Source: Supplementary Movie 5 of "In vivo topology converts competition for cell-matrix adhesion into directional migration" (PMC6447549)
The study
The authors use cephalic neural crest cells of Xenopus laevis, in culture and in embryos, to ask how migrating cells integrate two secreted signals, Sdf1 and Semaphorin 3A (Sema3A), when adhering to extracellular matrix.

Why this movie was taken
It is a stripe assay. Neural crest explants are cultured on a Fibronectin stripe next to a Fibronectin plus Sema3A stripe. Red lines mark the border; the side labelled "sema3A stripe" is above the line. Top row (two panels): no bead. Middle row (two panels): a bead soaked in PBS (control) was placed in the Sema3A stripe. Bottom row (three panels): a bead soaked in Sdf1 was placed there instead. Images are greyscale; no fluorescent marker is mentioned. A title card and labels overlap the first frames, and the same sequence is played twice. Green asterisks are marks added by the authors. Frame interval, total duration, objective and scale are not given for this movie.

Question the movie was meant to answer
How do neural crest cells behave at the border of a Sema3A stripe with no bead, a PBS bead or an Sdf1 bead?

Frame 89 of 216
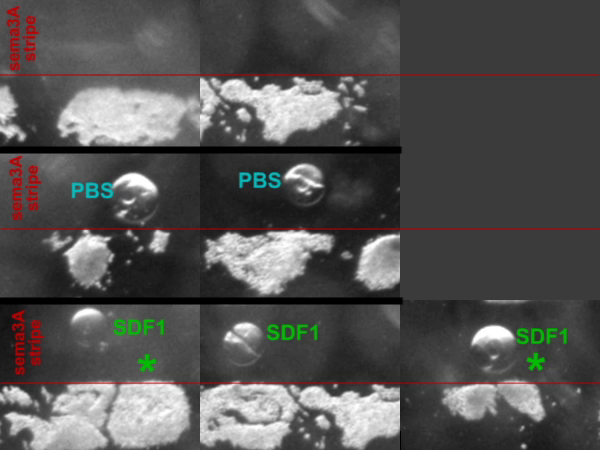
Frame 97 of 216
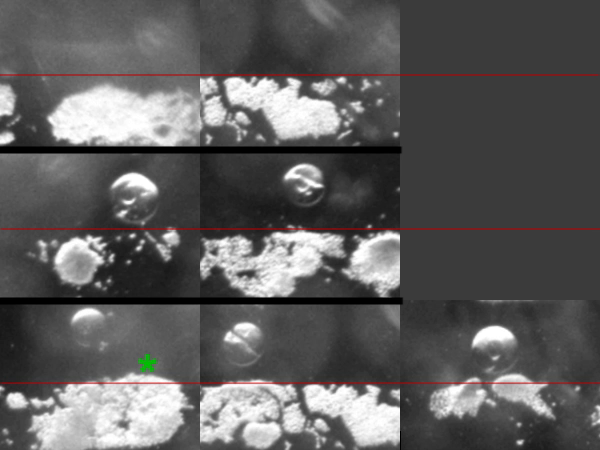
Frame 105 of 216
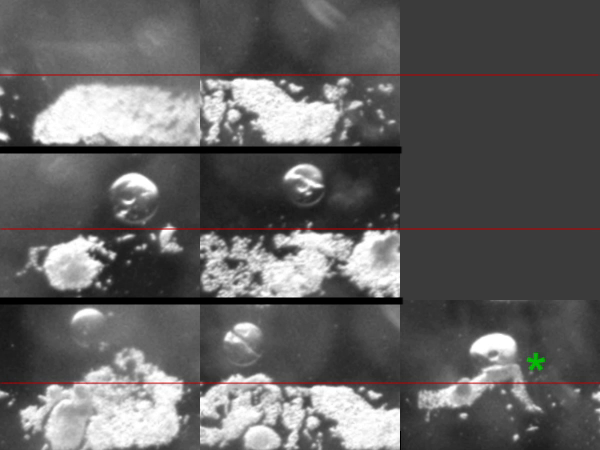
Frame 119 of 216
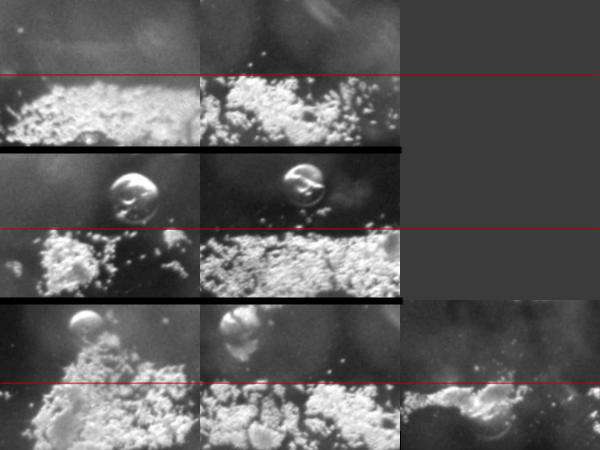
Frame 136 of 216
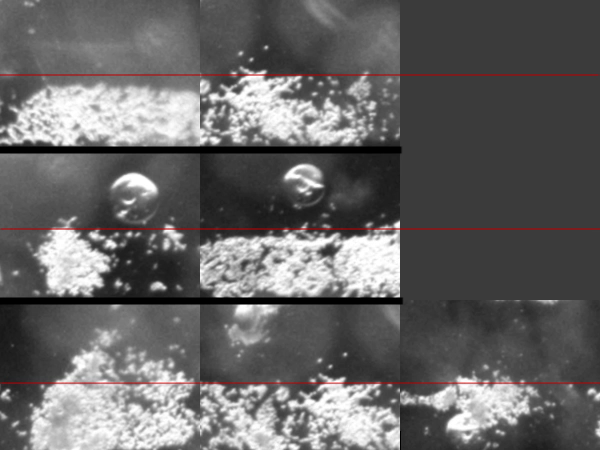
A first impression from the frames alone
A detached crest group travels deeper into Sema3A attached to its Sdf1 bead. Frames: a column reaches the bead by 109-113, breaks from its parent sheet by 116, and group and bead then move together farther from the border through 136, with the group fanning out beneath. The direction is away from the permissive stripe, so the cells are not pulling the bead home. Inference: a group that pushes its own attractant source could keep itself supplied with Sdf1 and become self-propelled through inhibitory territory. Established: crest is reported to push and follow free Sdf1 beads (notes, PMC2913244), but here it does so on Sema3A and cut off from its explant. A bead that drifts or rolls and carries passive cells is the alternative.

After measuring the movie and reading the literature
Sdf1 bead possibly captured by a second group
In one of three Sdf1 panels a clump of neural crest cells does break away stuck to its Sdf1 bead, but most of the bead's move coincides with meeting a second bright mass coming from the other side, and the bead then stops, so there is no sign that the clump drives itself onward; who moved the bead was not tested.

The claim was that a detached clump of neural crest cells travels deeper into Sema3A with its Sdf1 bead, perhaps propelling itself by pushing its own attractant. It rests on one event in one of three Sdf1 panels; the second play is the same footage. The decisive tests, force at the contact and a cell-free Sdf1 bead, cannot be made from this movie.

The detachment is real. A column crosses the border, touches the bead at frames 109-110, thins and parts from its sheet by 115-116, leaving a clump under the bead. The bead was fixed before contact; background and 2 of 2 PBS beads stay fixed. No cell mass clearly grips the PBS beads in the frames viewed, so they do not control for stickiness.

The sustained travel is not there. Of about 25 pixels of outward movement, 8 happen while the clump is joined or just parting, 1 in the next three frames, about 15 in frames 118-121, and about 2 in the last fifteen frames, although the clump is still attached and changing shape.

The large jump coincides with a second event. A bright lobed mass enters from the top from frames 105-109 and is joined to the bead by 119-120, when the bead's sideways movement reverses toward it. Several pixels of gap remain at 118, so contact and jump cannot be put in order; the bead may have been pulled, or may have rolled into the mass. The title card says Fibronectin stripes are surrounded by Sema3A stripes, so crest from another stripe is plausible, but the mass is unmarked and mostly out of frame.

In the other two Sdf1 panels the bead moves toward the cells that reached it, tracked for panel 1 and judged by eye for panel 3. Panel 3 also has a pale strip above its bead, yet that bead moved down, so a mass above does not alone decide direction. The early shift precedes any top contact and fits a brief shove by the lower cells, which is evidence against a purely top-driven account.

The paper describes crossing toward Sdf1; no passage retrieved mentions the moving bead, and Supplementary Fig. 4 and Movie 6 use grease to hold beads. Crest that pushes and follows free Sdf1 beads was reported in PMC2913244 (opened). What is left is a single instance on Sema3A with a severed clump. My reading is a loose bead nudged by one group and probably captured by another, about 60%; the self-propelled clump is about 5%.

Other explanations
1. The bead is pushed or rolls upward from the lower clump and meets the top mass passively (about 25%). For: first shift and rotation start when the lower cells touch, and a gap remains at f118. Against: after the strand parts upward movement is 1 px in three frames, then the jump reverses sideways direction.
2. Sustained self-propulsion of the severed clump on Sema3A (about 5%). For: the clump stays attached and alive-looking, and the first shift is outward. Against: 8 of 9 early px occur while it is joined or at parting, and travel stops after f121 with the clump still attached.
3. Drift or disturbance of a loose bead (about 8%). For: not immobilised. Against: fixed until cells touch it; background fixed; 2 of 2 PBS beads fixed. Limit: by eye no cell mass clearly gripped a PBS bead in the 4 frames looked at, so these do not control for stickiness or loose seating.
4. Splice or registration artefact (about 2%): background fixed.

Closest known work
PMC2913244 (opened) is nearest: beads move freely after being pushed by the cells, Sdf1 beads are tracked by groups of Xenopus crest cells that follow them, and PBS beads are ignored. Same: free Sdf1 bead displaced by crest that stays with it. Left as new: one instance on Sema3A, with a clump cut off from its explant and a second mass at the bead. Its Movie S3 could not be viewed.
PMC6447549 (source, opened): crossing into Sema3A toward Sdf1.
PMC7012813 (not opened, a check listing): model of crest chasing Sdf1-secreting placodes that are repelled on contact; differs, the bead is inert.
PMC4794234 (not opened, a check listing): self-generated gradients by attractant breakdown; a different mechanism.

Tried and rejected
Stage drift and splicing: rejected. Second play as replicate: rejected. Proving that top contact precedes the jump: tried, not achieved; gap still open at f118 and threshold-dependent. Tracking the panel 3 bead: failed after f103, the template jumped to cells, so its path is by eye. Panel 1 matches after f120 are weak (NCC 0.75-0.88). Top strip as a general edge effect: other panels show at most 23 bright px, apart from panel 1 where the bead lies in the strip. Physical speeds: not given, because frame differences alternate in size and no scale is stated.

